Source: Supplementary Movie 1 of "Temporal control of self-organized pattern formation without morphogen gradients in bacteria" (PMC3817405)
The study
The authors put a two-module circuit into E. coli strain MC4100Z1 and follow gene expression and growth in colonies. T7 RNA polymerase activates its own expression and drives production of a diffusible signal, AHL. AHL can induce T7 lysozyme, which inhibits the polymerase.

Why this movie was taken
It is the base condition, with no AHL added. About 1-4 cells were seeded in a 5 µl droplet of soft agar medium with antibiotics and 1000 µM IPTG, in a covered well, and grown at 30°C. It is a single-panel composite of three channels from a fluorescence microscope (5X objective): green is the phase image (not a fluorescent marker), blue is CFP (co-expressed with T7 RNA polymerase), red is mCherry (RFP channel, co-expressed with T7 lysozyme). Exposures were 0.5 s for CFP and 1.5 s for RFP. One image every 15 min, from 8 to 67 h of incubation; the file appears to contain repeated frames. No clock or scale bar is visible in the two frames checked; the movie's field size is not stated.

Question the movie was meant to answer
How do colony growth and the two reporters change over space and time?

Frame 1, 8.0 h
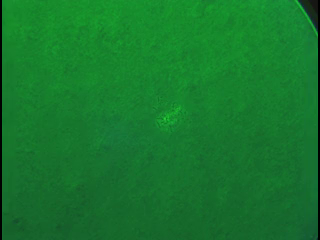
The system is a clone of E. coli growing in a soft-agar droplet, where each cell carries a self-activating switch and a delayed brake. T7 RNA polymerase transcribes its own gene, so a little polymerase makes more, and CFP rises with it. IPTG presumably permits this by relieving Lac repression. The polymerase also drives production of AHL, which diffuses between cells and, once concentrated enough, induces T7 lysozyme along with mCherry. Lysozyme binds and inhibits the polymerase. With no AHL added, the brake depends on signal the cells make themselves, so colony size and the droplet's boundary should matter. Strong T7 expression also commonly burdens growth, so the switch may feed back on the population that makes the signal.

At 8 h, the founders have divided into one small microcolony, still far from the droplet's curved edge. It is a loose, uneven patch of phase-bright granules, probably cells or small groups of them, with a few darker marks lying apart from the main cluster; the soft gel probably lets daughters separate. Neither CFP nor mCherry stands out in the colony above the diffuse background, so growth is established while both modules remain below detection. Too few cells, or too little accumulated reporter, could explain that equally well.

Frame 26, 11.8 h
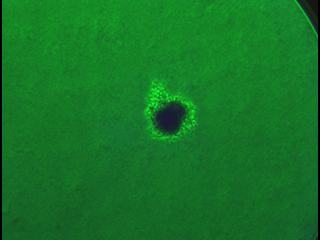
The clone is turning from a scatter of cells into a dense, probably multilayered colony. Cells in the original cluster have multiplied until their mass blocks or scatters most of the transmitted light. This opaque core first appears near 9.8 h and then expands quickly, while the outer boundary advances more modestly, so much of the new biomass is filling and thickening the patch. A granular fringe of smaller cell groups still surrounds the core. The side lobe extends from where outlying cells lay at 8 h, so their descendants probably built it. MC4100 strains are typically non-motile, which favours spreading by division and pushing over swimming.

A first trace of CFP may already be present. From about 11 h the core's CFP-channel signal creeps above that of the surrounding gel, which stays steady, so the polymerase switch has probably begun to fire in the most crowded cells. The excess is small, and autofluorescence from a thickening cell mass, or slight mixing between the channels, could supply part of it. mCherry is not evident. Rapid growth would dilute both reporters, and any AHL made by so small a colony can diffuse into the surrounding gel.

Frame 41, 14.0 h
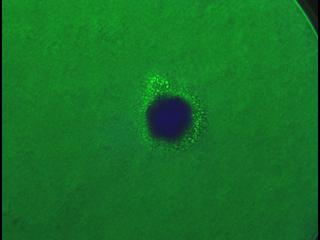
The circuit's activating module is now clearly detectable: T7 RNA polymerase is probably reinforcing its own expression, carrying CFP with it. The core was already opaque at 11.8 h, yet its CFP-channel excess over the gel climbs continuously and roughly triples by 14.0 h while the gel stays steady, so the loss of transmitted light does not explain it. The signal is strongest in the middle, where cells may express more per cell, or may simply be stacked deeper. Maturing CFP and slower dilution as crowded cells divide less could also contribute.

The colony keeps growing meanwhile. Its opaque core more than doubles in area, becomes rounder and advances into the base of the side lobe. From about 13.5 h the fringe also reaches farther out and looks finer and more diffuse, probably because cells are spreading thinly through the gel, or lie at other depths.

mCherry is still not evident, so there is no sign yet that self-made AHL has engaged the lysozyme brake.

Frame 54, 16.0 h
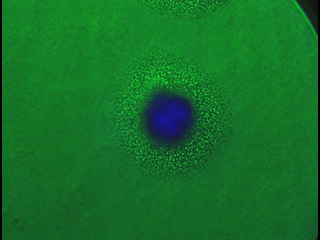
The colony has split into two behaviours: a core that widens only slightly but keeps accumulating CFP, and a thin population spreading quickly outward. The core's CFP brightens steadily and somewhat unevenly, strongest inside and weak at its rim, consistent with T7 RNA polymerase continuing to amplify itself. Slower dilution in crowded cells, reporter maturation or further thickening could add to this.

The granular fringe grows about 1.7-fold in radius and becomes a roughly circular halo that surrounds the old side lobe. If this field is 1.7 mm wide, as in the study's related images, the front moves at roughly 70 µm per hour. Non-motile E. coli pushing by growth alone expand at about 43 µm per hour on hard agar [PMC6411370], so a thin layer growing along the gel or an interface could account for much of this. Swimming is less likely: flagella-driven spread is already hard to detect in most strains at 0.3–0.4% agarose [PMC10579341], and the study's related droplets use 0.7% agar. CFP is not evident in the halo, perhaps because the layer is thin or its cells divide and dilute the reporter.

From about 14.9 h a second granular front enters the field, probably the fringe of a neighbouring colony, so another AHL source may share the droplet. mCherry remains undetected.

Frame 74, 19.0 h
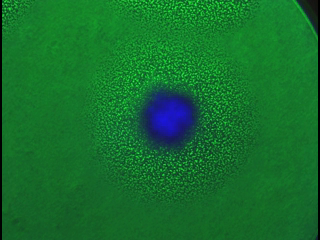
The core's T7 RNA polymerase module first keeps ramping up, then slows. CFP brightens clearly until about 17.5-18 h and changes little afterwards, while the core hardly widens. Production may be approaching balance with loss, as nutrients or oxygen run short in packed cells or the polymerase burdens its host. Lysozyme braking is also possible, but mCherry remains undetected, so nothing here supports it directly. CFP is typically stable, so a plateau would not mean the polymerase has disappeared. The brightness stays patchy and weak at the rim, consistent with uneven thickness or expression.

The halo continues outward on all sides, widening by about 40%, though more slowly than in the previous interval. Its granular texture persists behind the front without evident CFP, so a thin population still occupies the gel it has invaded. The neighbouring fringe advances too, narrowing the gap between them, and another fringe appears from about 17.5 h. Several colonies probably now share the droplet's nutrients and AHL.

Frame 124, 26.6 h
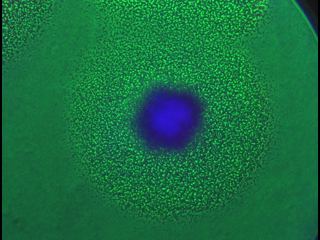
The second module is now becoming detectable: core cells probably have begun making T7 lysozyme with mCherry, as expected once self-made AHL accumulates in crowded populations. The core's mCherry lifts off from about 23–24 h and is strongest in the middle, where cells are probably stacked deepest, weakening toward the rim. The upper-left neighbour gains mCherry over the same hours and the upper neighbour's edge from about 25 h, which fits a cue shared across the droplet, either AHL or declining nutrients. Leaky expression slowly accumulating could contribute. CFP in the core stays on its plateau, compatible with braking but also with starvation. Because the plateau came about six hours before visible mCherry, lysozyme is a less likely cause of it, unless slow mCherry maturation hid an earlier onset.

The core's opaque area grows by about a third. The halo grows by about a quarter in radius, merges with the upper neighbour's fringe near 20 h, then decelerates and stops advancing by about 25.6 h. mCherry at its margin is barely above background then, so nutrient depletion or the burden of T7 expression explains the arrest more readily than visible lysozyme. From about 19.5 h, CFP-channel signal also rises diffusely, even in apparently uncolonised gel; out-of-focus light or medium fluorescence could explain this, so it does not establish halo expression.

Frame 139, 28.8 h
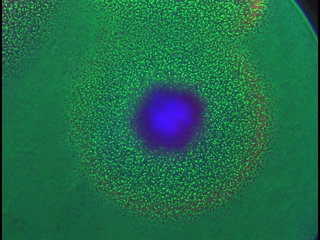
Cells at the halo's outer margin are now switching on the lysozyme module, so mCherry begins to trace a ring well away from the core. The ring becomes distinct around 27.5–28 h, about two hours after the front stopped advancing. It is strongest on the side facing the droplet's edge, then along the lower margin; the upper neighbour's fringe lights up earlier and more strongly, also where it faces the droplet's edge. The study's supplement reports that losing LuxR or LuxI abolishes the ring, so AHL signalling is required for it. A signal made mainly in the dense core should not favour cells farthest from it, however. Rim cells may have better access to nutrients or to oxygen, which mCherry maturation needs [PMC3796512], and arrested growth would let the reporter accumulate.

The core's mCherry roughly doubles and is still strongest in the middle. Its CFP jumps by about a fifth between 27.3 and 28.6 h while the open gel only drifts upward, so the earlier plateau was a pause rather than lasting shutdown. The core's widening is ending over the same hours; less dilution or a droplet-wide shift in physiology could therefore raise both reporters together. Lysozyme has not visibly stopped CFP accumulation. The halo interior also looks stronger in the CFP channel, but the surrounding gel changes too, leaving its expression uncertain.

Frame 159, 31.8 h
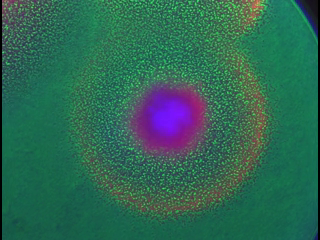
Core cells are now strongly engaging the lysozyme module, and the balance within the core shifts outward. mCherry climbs fast everywhere, but the flank facing the droplet's edge overtakes the middle from about 29–29.5 h and the lower rim follows, so the rim now carries more mCherry than the CFP-rich centre that led at first. Outer cells may have better oxygen or nutrients, or may see AHL held back by the droplet's boundary. The core has stopped widening, so less dilution can also help the reporter build up.

The halo's ring strengthens on that same side and extends faintly around the opposite margin, while its front stays where it stopped. Cells between core and ring show far less mCherry. Diffusible AHL alone should not skip them, so local cell density, oxygen or growth state probably also sets the response.

Central CFP stays high. Because CFP is stable and part of the core has reached the display limit, lysozyme could be inhibiting the polymerase without visible loss. The upper-left neighbour keeps gaining mCherry, yet its fringe is still moving into the gap beside this halo, so rising lysozyme expression and continued spreading can occur in one population.

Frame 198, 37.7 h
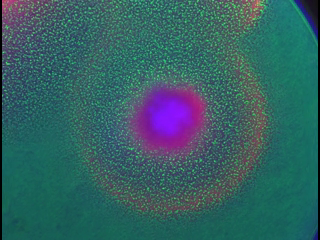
The colony has settled into a nearly arrested pattern, with both modules' reporters persisting in a core that no longer widens and may even contract slightly. mCherry edges up through the core and stays strongest on the flank facing the droplet's edge, so lysozyme has probably kept accumulating, but far more slowly than before 31.8 h. CFP stays high in the centre, where much of it is at the display limit. Balanced synthesis and loss, or stable reporters in cells that have nearly stopped expressing, would look the same.

The halo's front holds its position, and its mCherry ring does not move. The ring peaks near 33 h and then eases, while cells between ring and core gain a little mCherry, so the contrast between them begins to soften. A fixed ring argues against a travelling wave of AHL induction and favours a difference in cell state that is now lessening.

The upper-left neighbour behaves differently: its granular fringe keeps invading the gap and meets this halo, while mCherry strengthens toward its own interior. Some cells in the droplet can therefore still spread, so the halo's arrest is probably local rather than droplet-wide exhaustion. The CFP-channel signal also rises in the halo, but the open gel changes with it, so halo expression remains unproven.

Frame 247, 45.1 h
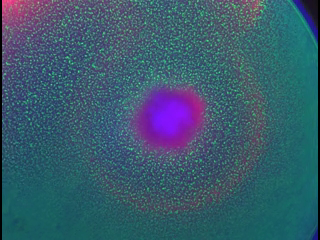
The droplet's thin populations are still spreading, while the core stays arrested with both reporters high. The upper-left neighbour's fringe invades steadily until the gap beside this halo is filled and the boundary between the two is hard to find. Fine granularity now also appears beyond the halo's mCherry ring, toward the droplet's edge and below, where the gel was smooth at 37.7 h. The halo's arrest was therefore not permanent: cells probably resumed slow outward growth or movement, unless newcomers came from neighbouring colonies.

The mCherry ring stays where it formed instead of following these cells, and it weakens, as does the bright edge of the upper neighbour. Renewed division could be diluting the reporter, or its synthesis may have stopped; bleaching and cell loss are alternatives. In contrast, mCherry keeps rising toward the upper-left neighbour's interior, so lysozyme expression is probably still active there. The core's mCherry skirt recedes slightly, more along its lower and inner sides than on the flank facing the droplet's edge. Its CFP-rich centre shows no loss, but about half of it sits at the display limit, so a modest decline caused by lysozyme could be hidden.

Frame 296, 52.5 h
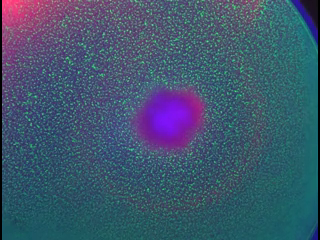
The droplet's thin populations keep colonising the remaining gel, while expression in the old core begins to ebb. Granularity fills in below the halo and toward the lower left, and thickens toward the droplet's edge, so some cells still have enough nutrients to divide or move. The halo's former boundary is now mainly a fading mCherry trace.

That ring weakens steadily without moving, and the upper neighbour's edge fades too. Cells remain visible at the ring, which makes wholesale cell loss less likely; dilution by renewed growth, or halted synthesis with slow bleaching or decay, fits better. Toward the upper-left neighbour's interior, mCherry still brightens and spreads, so lysozyme production there probably outpaces such losses.

The core does not widen; its mCherry slips a little, and its brightest CFP zone contracts from about 49 h. This is the first hint of net CFP loss since the late rise. It is only a hint, because the open gel's CFP-channel signal dips slightly at the same time, which points to a change in illumination for part of it. Lysozyme may be limiting resupply, but starvation, bleaching or cell deterioration could do the same, and inhibiting the polymerase would not itself remove existing CFP.

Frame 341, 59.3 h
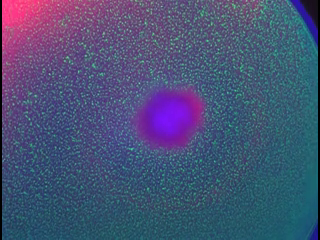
The droplet's populations are settling into an almost stationary lawn in which lysozyme expression is still increasing in one place. Toward the upper-left neighbour's interior, cells keep gaining mCherry, which brightens steadily and extends farther into the shared gel. Because recognisable cell clumps within this gradient hold their positions, the change is better explained by accumulation in resident cells than by mCherry-bright cells moving in. That population may be denser, with more local AHL, or may simply remain metabolically active longer. The fixed clumps also argue against sustained swimming here, although individual cells between them cannot be followed.

Around the central colony, the old mCherry ring loses little more of its own signal, but the gel beyond it brightens, so the ring is becoming hard to tell from its surroundings. Granular growth remains there, and strong induction at the ring was probably temporary. Texture still fills in, most clearly toward the lower left and more modestly below and toward the droplet's edge, consistent with slow residual growth.

The core does not expand. Its CFP holds roughly level after the earlier dip, so net loss does not visibly continue, while mCherry persists on the droplet-facing flank and slips slightly elsewhere. Lysozyme braking and ageing cells remain indistinguishable.

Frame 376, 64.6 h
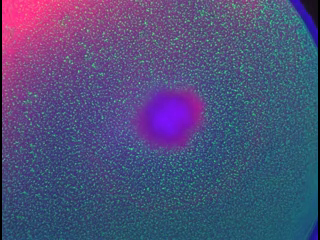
The droplet's lawn is now nearly static, but lysozyme expression probably continues in and around the upper-left neighbour. mCherry there rises gradually, and its brightest zone extends farther along the gradient while the same cell clumps stay in place. Accumulation in resident cells still fits, with AHL spreading from a dense source a plausible driver. However, the glow is smooth rather than confined to the granules, so some of its reach could be light scattered from that brightening neighbour; my earlier reading did not allow for this.

The central colony takes no visible part in this rise. Its core keeps its size, its mCherry flank persists without strengthening, and the CFP-rich centre changes too little to confirm further net loss. Stable reporters in nearly inactive cells would explain this as well as a slow balance between polymerase and lysozyme. The old mCherry ring is barely traceable among persisting cells, supporting temporary induction there. Granularity sharpens slightly near the droplet's edge, so a little growth may continue.

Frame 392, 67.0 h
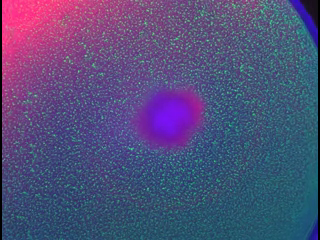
The droplet ends the movie almost unchanged, with growth and most expression close to a standstill. The exception is still the upper-left neighbour, where mCherry edges slightly farther along its gradient while the same cell clumps hold their places. The brightest zone may be near the display limit, so continued lysozyme synthesis there could be under-read. Slow mCherry maturation or scattered light could also account for so small a change.

The central core neither widens nor visibly loses reporter: CFP stays strongest in the centre and mCherry on the flank facing the droplet's edge. Lysozyme-linked expression has thus coexisted with high CFP for more than a day, without a visible shutdown. That does not show the brake failed, because stable CFP would outlast an inhibited polymerase, and starved cells would look the same. Separating these would need a short-lived reporter or a direct measure of polymerase activity.

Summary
Each E. coli cell carries a T7 RNA polymerase switch that activates itself, reported by CFP. The polymerase also drives AHL production, and AHL can induce lysozyme, reported by mCherry, which inhibits the polymerase. At 8 h the clone was a small microcolony with neither reporter detectable. By 11.8 h it had built an opaque core with a first faint CFP excess, which was clear by 14 h. By 16 h a thin granular halo was spreading quickly around a core that widened little. Core CFP paused from about 18 h and jumped again between 27.3 and 28.6 h. mCherry appeared from about 23–24 h, first strongest in the core's middle, and the neighbours gained it within a few hours. The halo's front stopped by about 25.6 h, and an mCherry ring became distinct at its margin around 28 h. By 31.8 h the core carried both reporters and its droplet-facing flank led in mCherry. Thin growth later resumed and filled most of the gel, while the ring faded in place. By 67 h growth was nearly still, core CFP persisted, and mCherry was strongest toward the upper-left neighbour. Lysozyme braking was never directly visible.

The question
Partly answered. Growth in space is clear: a dense core forms early (8 to 16 h), a halo spreads and pauses by about 25.6 h, and a thin lawn fills most of the gel by 52.5 h. Reporter order is also clear in the core: CFP precedes mCherry by roughly twelve hours (about 11–12 versus 23–24 h), although slower mCherry maturation could lengthen that gap. CFP is concentrated centrally, whereas mCherry starts in the core's middle and then favours its droplet-facing flank, a fading halo ring and the upper-left neighbour (31.8, 52.5 and 67 h). Halo CFP remains uncertain because the open gel's signal changes too. The movie itself does not show that AHL caused induction; the study's supplement does, for the ring, which is lost without LuxR or LuxI. Whether lysozyme inhibited polymerase, or whether expression slowed growth, cannot be read here.

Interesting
1. mCherry appeared at the halo's outer margin while cells between ring and core showed far less. AHL signalling is required, but oxygen, nutrients or growth state may set where cells can respond or mature mCherry. The pattern is clear; its cause is a guess. A constitutive mCherry reporter beside the circuit, together with altered oxygen supply, would separate expression capacity from AHL response.

2. The halo stopped about two hours before its margin showed a distinct mCherry ring, and granular growth appeared beyond it from about 41–43 h while the ring faded in place. Visible lysozyme is therefore an unlikely cause of the arrest; arrest may instead have let reporter accumulate, and renewed growth may have diluted it. Confidence is moderate for the order and the renewed spreading, low for dilution, since neighbours could have contributed. Single-cell tracking and differently marked founders would tell.

3. Colonies in one droplet diverged: the upper-left neighbour kept spreading and gaining mCherry while the central core levelled off. Local density, founding time or mutation could explain this. The difference is clear, though scattered light may exaggerate its reach and its brightest zone reaches the display limit. Reseeding cells from each colony, and mapping AHL with sensor cells, would distinguish inherited from environmental causes.

